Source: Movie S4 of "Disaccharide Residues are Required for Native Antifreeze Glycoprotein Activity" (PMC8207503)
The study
The authors chemically modify the sugar hydroxyl groups of natural antifreeze glycoproteins (AFGPs), purified from the Antarctic toothfish Dissostichus mawsoni, and compare the variants with the native protein for thermal hysteresis (the gap between melting and freezing points), ice crystal growth and inhibition of ice recrystallization.

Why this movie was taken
It is one of a set filming a single seed ice crystal in native AFGP or a variant. Here the printed label reads AFGP-ipp at 10 mg/mL: an isopropylidene group replaces the hydroxyls at C-3 and C-4 of the galactose. The sample is in water in a nanoliter cryoscope and is cooled slowly from near the melting point (stated rate for hysteresis measurements 0.074 °C/min). It is a single light-microscope view without fluorescent markers; no cells are present. No clock, temperature readout or scale bar is visible in the two frames seen; the paper gives seed crystals as about 10 µm across.

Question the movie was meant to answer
Does the ice crystal change in size or shape in the presence of this variant as the temperature is lowered, and if so how, and in which directions?

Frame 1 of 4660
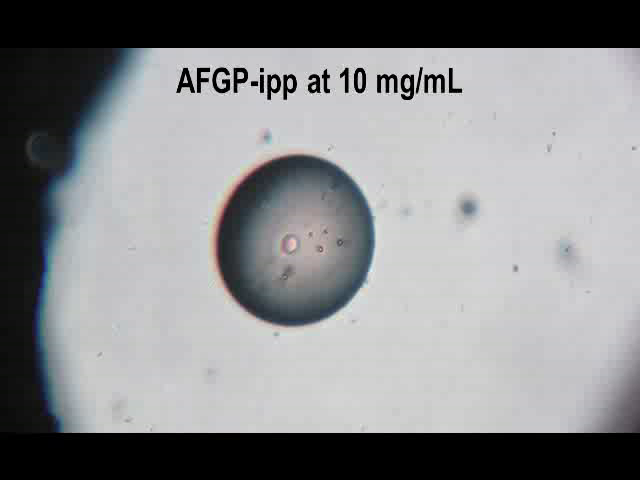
The system is a single ice crystal in a droplet of antifreeze glycoprotein solution, probably held in oil in a cryoscope well. AFGPs are repeats of Ala-Ala-Thr whose threonines each carry a galactose–N-acetylgalactosamine disaccharide. In earlier work, native AFGPs adsorb mainly to ice prism planes. Ice can then advance only as curved fronts between the bound molecules, which lowers the local freezing point (the Kelvin effect) and holds the crystal within a hysteresis gap. Crystals held this way often become faceted hexagonal bipyramids, and below the gap they burst out, typically along the c-axis.

In AFGP-ipp, the isopropylidene acetal caps the galactose C-3 and C-4 hydroxyls, removing two hydrogen-bond donors and adding two methyls. Cooling will test whether the molecule still binds ice: a crystal that stalls or facets would suggest binding, whereas one that grows freely as a rounded disc would suggest binding is lost.

At present most of the droplet is liquid, and the seed is probably the small, pale body near its centre. Its slightly elongated outline has no clear corners, as expected near the melting point, although facets could be unresolved at this size. The specks beside it could be debris or other ice fragments. One frame cannot show whether growth is arrested.

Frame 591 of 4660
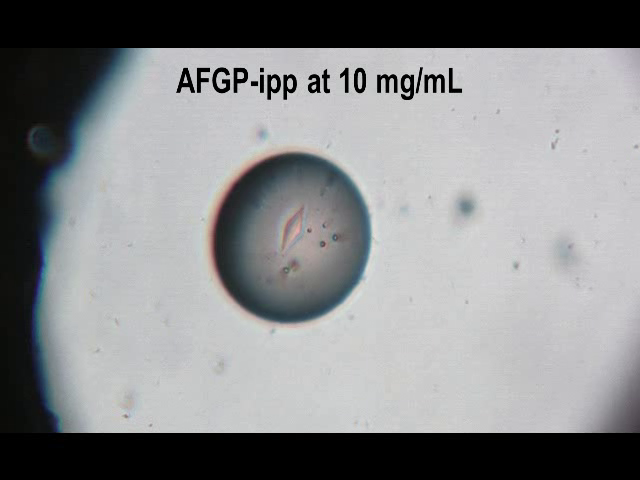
The ice crystal is growing in two spurts while being shaped by AFGP-ipp, so the capped glycoprotein probably still binds ice. By about frame 100 the seed has become a lozenge with two pointed ends, the side-on outline expected of a hexagonal bipyramid. It then hardly changes until about frame 270, lengthens by roughly half again up to about frame 490, and stalls once more. Overall it reaches about 2.3 times the seed's length, while its waist hardly widens.

The long axis is therefore probably the c-axis. Molecules adsorbed on prism or nearby pyramidal faces would pin the sides, while water still joins at the tips. If each new basal layer is stopped at its edges before covering the one below, successive layers shrink and build tapering pyramids.

The pause between spurts suggests that the pointed crystal can be held for a time and then released, probably as supercooling deepens. Without a temperature readout, cooling in stages would look the same.

Losing the C-3 and C-4 hydroxyls thus has not abolished face-selective inhibition, but the crystal is not yet held for good. The neighbouring specks neither grow nor facet, so they are probably not ice.

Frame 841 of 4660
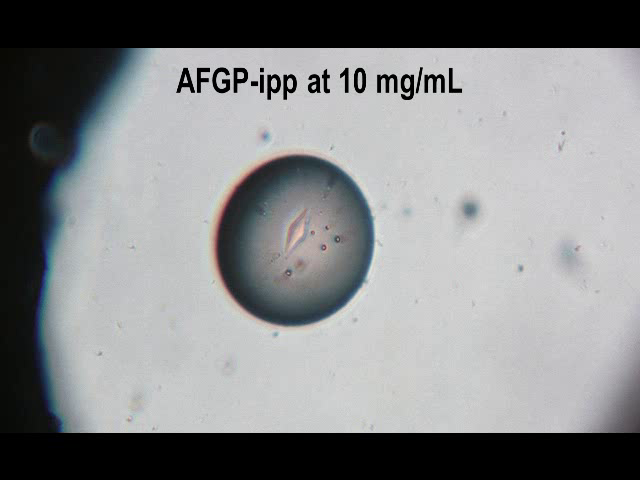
The ice crystal is being held by AFGP-ipp: its length, waist and pointed tips stay the same throughout, within about 2%, apart from slight drift and focus changes. The stall had already begun before this interval, so growth along the probable c-axis has now paused for a second time.

Closing of the bipyramid cannot be the whole reason, because the crystal was already pointed during its first pause and later grew by another half. More probably, AFGP-ipp on the inclined faces and around the small tips holds the ice between bound molecules at a curvature that balances the supercooling, until the supercooling exceeds what that spacing can balance.

The sharp outline argues against melting, which usually rounds corners. However, a temperature hold could also keep the size constant. Without a readout the stall suggests a hysteresis gap but does not prove one.

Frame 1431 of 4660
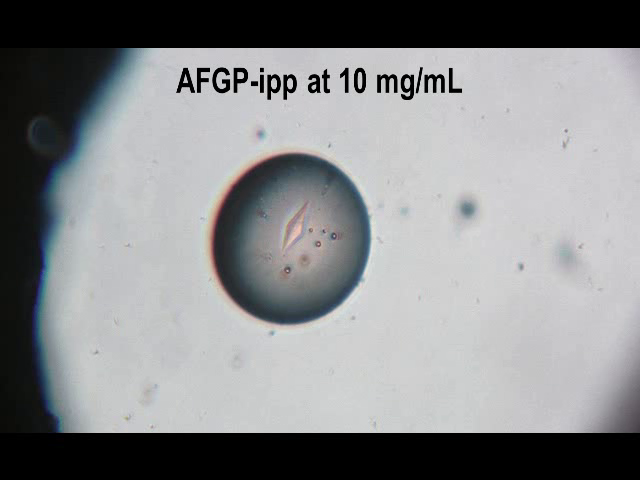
AFGP-ipp holds the ice crystal for most of this interval, but the hold slips once at one tip. At about frame 1290 that tip jumps outward within some 16 frames, lengthening the crystal by roughly a tenth. It then stops again, while the other tip and the waist do not measurably move. The neighbouring specks keep their sharpness through the jump, so it is growth and not a focus change.

Such a stop-and-go advance fits pinning. Ice bulging between bound molecules at the tip probably gets past one weak spot as supercooling deepens, fills a small new volume, and is caught again by glycoprotein on the fresh faces. The inclined faces stay straight and the ends pointed, with no side branch or rounding.

A long stall broken by a small slip therefore suggests real but shallow inhibition along the probable c-axis, with the sides held much better. A slip like this needs some supercooling, so a hold exactly at equilibrium is now less likely.

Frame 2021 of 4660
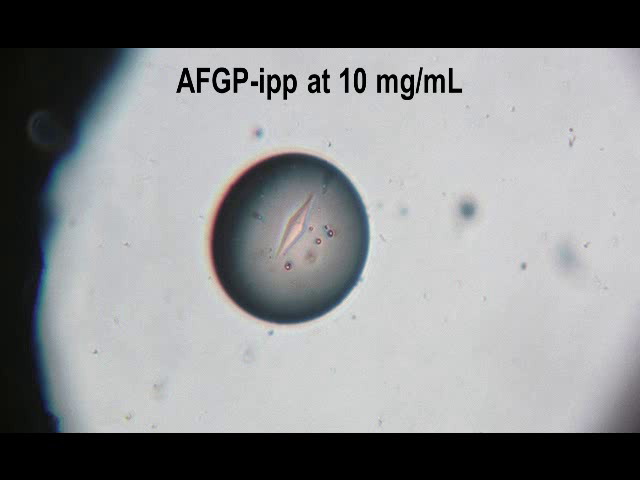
The ice crystal is growing again along its probable c-axis while AFGP-ipp still holds its waist. Both tips advance, making the crystal about a quarter longer, with no measurable widening. The advance is partly in small steps, the clearest at one tip near frame 1790, so the slip seen in the last interval was not an isolated event.

Because length increases without width, the crystal is not simply thickening on all faces. Its ends become narrower and drawn out, with slightly concave flanks. Water is probably joining at the tips in successive layers, and with deeper supercooling each layer may spread closer to the edge of the one below before adsorbed glycoprotein stops it, giving a steeper taper. The pinned waist suggests that binding there remains effective despite the capped hydroxyls.

Renewed growth makes a hold exactly at equilibrium unlikely, and continued cooling is the simpler explanation. However, slow growth at a fixed supercooling is also possible. Each step is small and is caught again, so this is not a runaway burst.

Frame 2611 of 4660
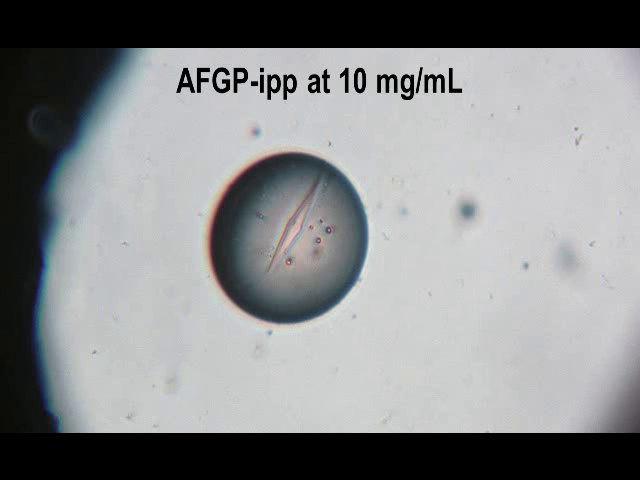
The ice crystal is being drawn out into a double-ended spike, with AFGP-ipp still apparently blocking most sideways growth. Both tips advance, making the crystal about half as long again, while the waist widens by a tenth at most. One tip does part of this in two sudden slips, near frames 2060 and 2560. Each adds roughly 5–10% to the crystal's length within about 16 frames, after a slower creep. The other tip creeps more evenly.

The earlier bipyramid persists as a bulge at the middle, with narrow spires extending from its ends. Its older faces have not been visibly overgrown, so adsorbed glycoprotein probably keeps them pinned while water joins at the tips. The change from broad flanks to slender spires fits my suggestion that newer layers are stopped closer to the edges of those below, giving a steeper taper.

The capped hydroxyls are thus not essential for shaping ice, but inhibition is strongly directional: sides held, probable c-axis tips leaking. The repeated slip and re-arrest suggests that ice at a tip is pinned until supercooling passes a local limit, and is then caught by freshly adsorbed glycoprotein. These are small, self-limiting releases rather than a burst that consumes the droplet.

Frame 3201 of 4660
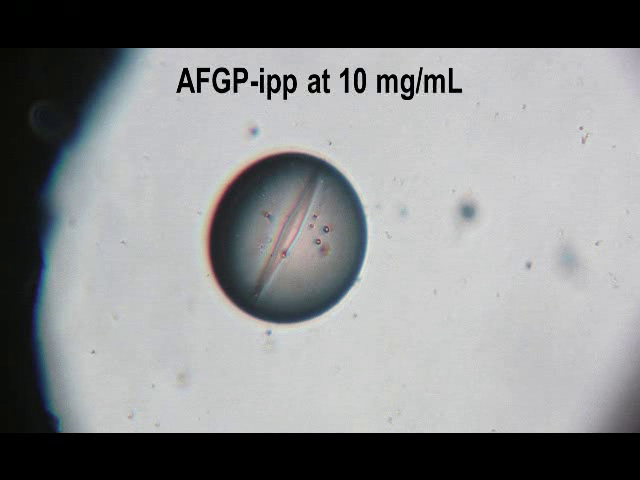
The ice crystal keeps lengthening along its probable c-axis, but it is now also filling out beside its old waist. It becomes just over a quarter longer, almost entirely at one end. That end makes a sudden slip near frame 2795, worth roughly 5–10% of the length, and its later advance slows. The opposite tip already lay near the droplet edge, so the droplet boundary probably limits it, and now perhaps the second tip too. The slowdown therefore need not mean stronger inhibition.

Meanwhile the slender spires thicken, partly in a quick change near frame 2935, and the concave flanks straighten, so the central bulge merges into a broader, spindle-like body. The waist itself widens little, if at all. Layers of water are probably spreading over the newer spire surfaces, where AFGP-ipp may be too sparse to stop them at deeper supercooling. Blur near the droplet edge could exaggerate this thickening, but the neighbouring specks stay sharp through the quick change.

My "sides held" should therefore be restricted to the waist: inhibition still favours elongation, but the spires leak sideways. As before, each slip is caught again and does not run away.

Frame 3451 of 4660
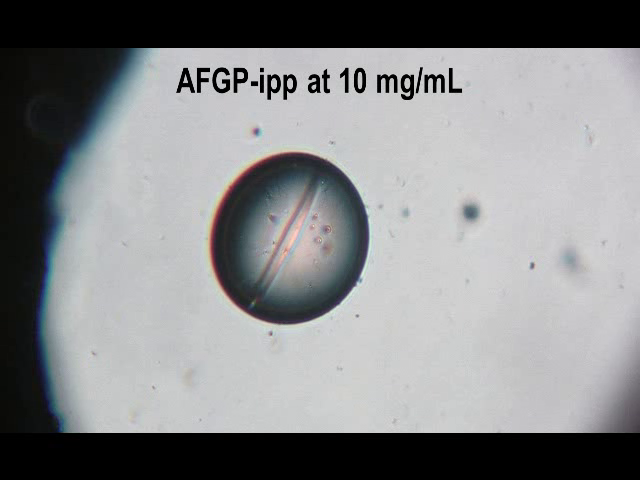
The ice crystal is turning from a spindle into an almost parallel-sided rod that nearly spans the droplet. It changes little for the first half of the interval. Then one end advances fairly abruptly to the dark rim, a gain of under a tenth of the crystal's length, and the spire behind it broadens. Afterwards the flanks straighten further and the central bulge nearly disappears, without measurable widening of the old waist.

The spires thus fill out toward the waist's width but apparently not beyond it. New layers probably spread over the stepped, inclined flanks until they lie flush with the prism faces, where adsorbed AFGP-ipp still resists growth. Deeper supercooling could favour this, though a late focus change sharpens the edges and may exaggerate the straightness.

This end still had room to grow, so the droplet boundary had not yet stopped it, as I suggested last time. The quick step could be a small local escape from inhibition, but prism-face growth has not visibly broken through.

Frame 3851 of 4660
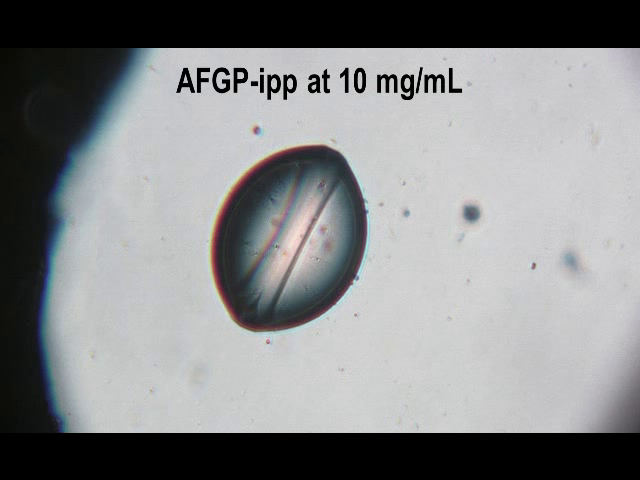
The ice crystal is now growing sideways as well as lengthwise, so AFGP-ipp no longer holds its waist. The rod changes little at first, then widens steadily to roughly twice its earlier width. One flank stays straight while the other bows, so binding still shapes the ice, although the curved droplet surface may distort that edge.

Both ends push outward against the droplet's skin, drawing the round droplet into a lemon shape along the probable c-axis. The boundary therefore deforms rather than stopping the tips, contrary to my suggestion that it limited them. Water is still joining at the ends, and freezing expansion may add to the push.

Deeper supercooling probably lets ice squeeze between bound molecules and bury some of them, making layers advance over the prism faces. My last note's limit at the waist's width was only temporary. Liquid remains on both sides and the spread is gradual, so inhibition looks weakened rather than abolished, and this is not yet a sudden burst.

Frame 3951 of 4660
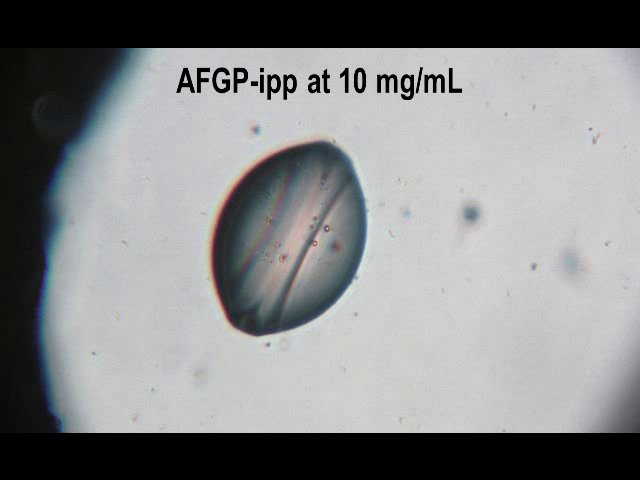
The ice crystal keeps thickening across its prism sides at least as fast as before, as AFGP-ipp continues to yield, with liquid still on both flanks and no burst. Before the focus begins to shift, the flanks have moved apart by roughly a quarter. The droplet becomes nearly 5% longer, so lateral growth and growth along the probable c-axis continue together.

The straighter flank moves outward by about the same amount along most of its length, but near one end it begins to swing farther out. Ice near the ends may therefore be advancing a little faster than over the older waist, where glycoprotein has had longest to collect. Refraction through the lemon-shaped droplet could also bend this edge. The late focus shift exaggerates the final width, so the last part of the apparent spread should not be counted as ice.

This favours leaky rather than abolished inhibition: with deeper supercooling, ice probably passes between adsorbed molecules faster than new ones can pin it.

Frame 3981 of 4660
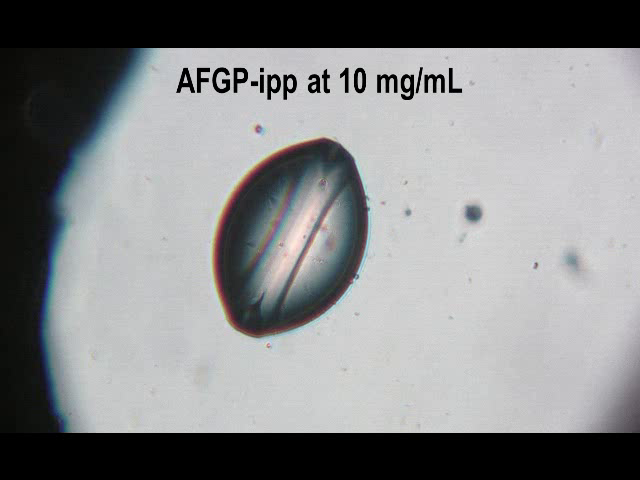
The ice crystal is probably still growing at its recent pace: the droplet lengthens by about 1% in this short interval, close to what the previous stretch predicts, so AFGP-ipp has not renewed its hold. Liquid remains on both sides.

The larger visible change is optical. As the focal plane shifts, the two flanks look sharper and about a tenth closer together, and the droplet rim looks thicker. Since the droplet is lengthening at the same time, this should not be read as melting, and the flanks cannot report thickness here.

The flank that swings outward near one end keeps its bend through this refocusing. That bend is therefore not just blur, although refraction in the curved droplet could still contribute. A dark, pointed notch at the opposite end, already present, is now clearer. It may be a pocket of liquid or a step where ice meets the droplet's skin.

With no burst and no measurable pause, the evidence still favours leaky inhibition.

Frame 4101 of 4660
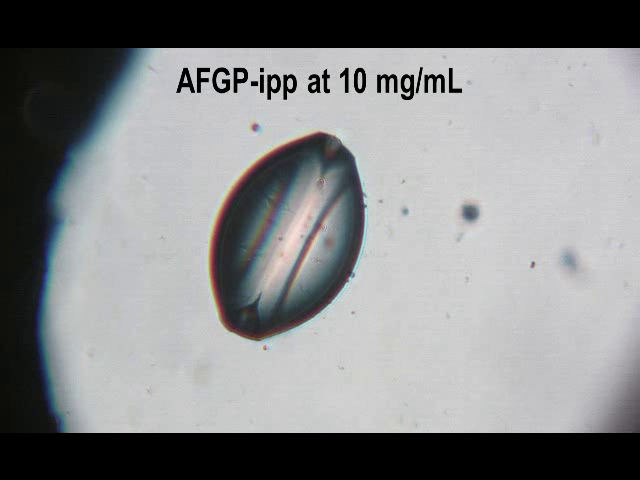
The ice crystal keeps growing both along its probable c-axis and sideways, so AFGP-ipp is slowing neither direction enough to stop it. Both ends push the droplet's skin farther out, lengthening the droplet by about 4% while it becomes very slightly narrower. Focus drifts away and returns midway, but the longer shape remains afterwards.

Both prism flanks end farther out than they began at comparable focus, by roughly 15% in spacing. The sharper one now lies beyond small specks that it only reached earlier. It bends more clearly near the end where it already flared. Liquid remains beside both. This weakly supports ice advancing faster near the ends than over the older waist, although refraction through the more pointed droplet could exaggerate the bend.

Notches now stand out at both ends. They may be liquid pockets, perhaps enriched in AFGP-ipp rejected by the growing ice, or steps against the skin. Inhibition still appears leaky. It was strongly directional while the waist held, but tips and sides now gain at comparable rates, and there is no burst.

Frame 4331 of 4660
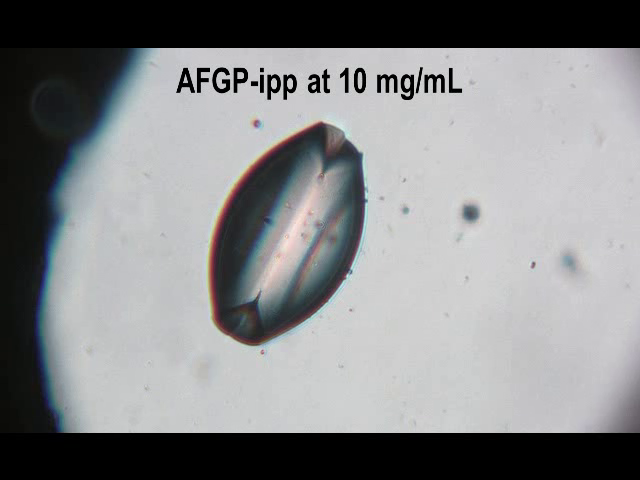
The ice crystal keeps pushing out along its probable c-axis while thickening on both prism sides, so AFGP-ipp is still slowing growth without stopping it. The droplet lengthens by about 6% and narrows by about 3%, so the ice is stretching the droplet rather than simply inflating it. The sharper flank moves steadily outward into the remaining liquid and becomes shorter and fainter. The opposite flank also moves outward before it merges with the dark rim, where it can no longer be followed.

The ends are becoming broad and angular. A sharp shoulder now lifts the skin beside one tip, near where the moving flank meets it, and both notches enlarge steadily. Enlargement alongside growth makes fixed steps less likely. The ice may be advancing faster at its outer corners than at the middle of each end, leaving hollows filled with solution enriched in rejected glycoprotein, which would further slow freezing there.

The flanks spread at about their earlier pace, but lengthening is somewhat slower than before. Resistance of the stretched skin, a shrinking supply of liquid or more concentrated glycoprotein could each explain this. It is still progressive leakage, with no burst.

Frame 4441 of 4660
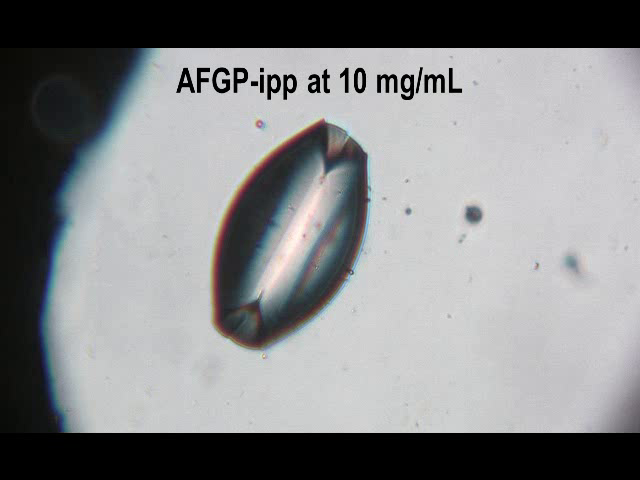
The ice crystal keeps creeping outward along its probable c-axis, so AFGP-ipp is still slowing growth rather than stopping it. The droplet lengthens by only about 2%, gradually and more slowly than in the last interval, and becomes about 1% narrower. The visible prism flank still edges outward at about its earlier pace while losing contrast, until focus shifts at the end. The central bright band narrows only with that focus shift, so this should not be read as ice shrinking.

The end with the raised shoulder becomes more angular, and the skin between shoulder and tip looks flatter. The fan-shaped hollow there also seems broader, although refocusing exaggerates its new creases. This fits my suggestion that corners lead while the middle of each end lags, probably because rejected glycoprotein concentrates there. These creases could instead be wrinkled or bent droplet skin stretched between ice corners.

The slowing is thus clearer along the probable c-axis than at the sides. It could reflect resistance of the stretched skin or solution becoming more concentrated in glycoprotein, and slower cooling cannot be excluded. No burst occurs.

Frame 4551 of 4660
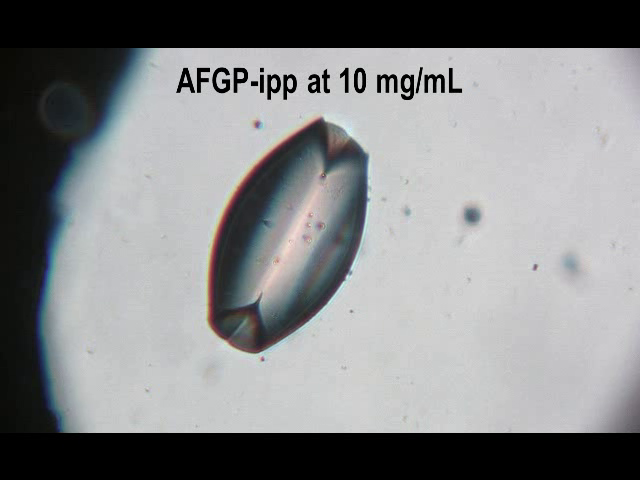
The ice crystal is still creeping outward under leaky inhibition by AFGP-ipp, with no burst. The droplet lengthens by about 1.5% along the probable c-axis, without measurable widening, so the lengthening continues to slow. The angular shoulder and both end hollows persist through a defocus and return, so they are real features. Whether the hollows deepened is unclear, and they could still be liquid enriched in rejected glycoprotein or creased droplet skin.

The visible flank sharpens and then fades as focus passes through it, so its contrast cannot be used as a sign of lateral growth here. The broadening of the bright central band is likewise optical.

Small round bodies over the crystal sharpen as focus shifts. Their arrangement matches the specks that lay beside the crystal from the start of the movie, so they are particles that the spreading ice has come to overlap, and not bubbles of gas newly rejected by freezing. That they now lie over ice confirms, without relying on the blurred flanks, how far the crystal has spread sideways. Weakened binding on the prism sides, rather than its loss, still fits the slow pace.

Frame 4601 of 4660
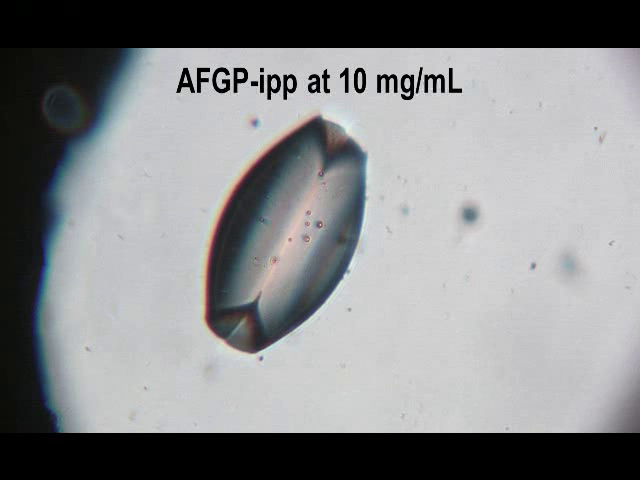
The ice crystal does not measurably grow over this short interval. After allowing for a small drift shared with the surrounding specks, the droplet's length and width change by no more than about 1%, close to the measurement limit. At the recent creep rate only about that much was expected, so this is not evidence of renewed arrest by AFGP-ipp. It does show that inhibition has still not failed in a sudden burst.

The angular shoulder and both end hollows keep their shape. If the hollows hold liquid, they are not visibly freezing shut, as expected if rejected glycoprotein has concentrated there, though creased droplet skin remains possible.

The round bodies over the crystal become crisper gradually but keep their places relative to one another and do not clearly enlarge. This fits the original specks coming back into focus as the ice overlaps them, and gives no sign of gas bubbles growing as ice forms.

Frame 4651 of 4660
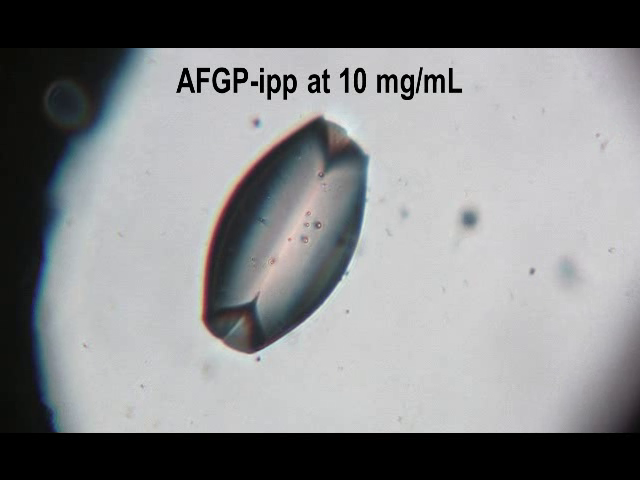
The ice crystal does not measurably grow in this last short stretch, and AFGP-ipp inhibition shows no sudden failure. Late on, the droplet turns by about one degree, but the surrounding specks and the well edge turn with it, so this is movement of the whole sample and not crystal growth. Once that rotation is allowed for, length and width change by less than about 1%, too little to tell slow creep from arrest. The shoulder and end hollows persist.

Several round bodies over the crystal become fainter as focus shifts, which supports reading their earlier sharpening as optical.

Across the movie, the capped glycoprotein shaped the ice into a bipyramid and favoured growth along the probable c-axis, then the sides leaked as well. The C-3 and C-4 hydroxyls therefore seem unnecessary for binding ice, although the modification may weaken it. Without a temperature record or native AFGP for comparison, this view alone cannot give the hysteresis gap.

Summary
AFGPs probably adsorb to side faces of ice, so water can advance there only as curved fronts between bound molecules, which slows growth without melting the crystal. No clock is visible, so times are frame numbers. The rounded seed (1) became a pointed bipyramid by about 100, paused, lengthened from about 270 to 490, then stalled, with one abrupt slip at one tip near 1290. From 1431 to 2611 both tips advanced along the probable c-axis, partly in sudden small steps (about 1790, 2060, 2560), while the waist nearly held, giving a slender double-ended spike. The spires then filled out, with further slips near 2795 and 3340, making an almost parallel-sided rod by 3451. From about 3580 the rod widened, roughly doubling by 3851, and its ends began drawing the round droplet into a lemon shape. Outward growth continued with steadily slowing lengthening, angular ends and persistent end hollows (4331), until it was barely measurable (4601–4651). The slips were small and caught again; no runaway burst was seen. AFGP-ipp therefore shapes ice, but its inhibition appears leaky: first at the tips, then the spires, then the sides.

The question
Yes: the crystal changes in both size and shape. It first lengthens along the probable c-axis, to a little over three times the seed's length by 2021, while its waist hardly widens. It later thickens sideways (spires from about 2935, the waist from about 3580), and its ends keep pushing outward. The movie answers clearly that growth is anisotropic and faceted, best shown by 1, 591, 2021, 2611 and 3851. It answers only partly how this relates to cooling. Without a temperature readout, I cannot say when cooling occurred, or whether the stalls were a true hysteresis gap. The axis is inferred from shape, and focus and refraction blur the late flanks. In the companion movie of native AFGP 1–5, thin needles shoot from a small held crystal to the droplet edge instead. The small native isoform AFGP 8 passes through almost the same shapes as AFGP-ipp, so the variant behaves like a weak antifreeze rather than an inactive one.

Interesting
1. The tips advanced by stop-and-go slips (about 1290, 2060, 2560, 2795, 3340), and the waist resisted while newer spires leaked (2021–3451). Ice may be pinned until supercooling passes a local limit, and older faces may have collected more glycoprotein. Sure of the slips and the pattern, unsure of the cause, since the faces also differ in orientation and cooling could have been stepwise. Test: record temperature with each slip, vary the hold time before cooling, and image fluorescently labelled AFGP-ipp.

2. Hollows appeared at both ends and enlarged (one visible from about 3760, both by 4101, growing to 4331), then persisted. They may be solution enriched in rejected glycoprotein, which would freeze last. Similar hollows form in the AFGP 8 movie, so they are not special to this modification. Low confidence in their content; dented or creased droplet skin is possible. Test: labelled protein with confocal imaging, and larger droplets whose boundary the ice does not reach.

3. The droplet ended about 40% longer but about 13% narrower than at the start. If its unseen depth narrowed similarly, volume rose by only several percent, which freezing expansion could supply, so directional growth did most of the reshaping. Fairly sure of the shape change, less of the volume. The native AFGP 1–5 and other variants also end as lemon-shaped droplets, so this reports directional ice growth against a soft boundary, not leakiness as such. Test: image from two sides at matched supercooling.

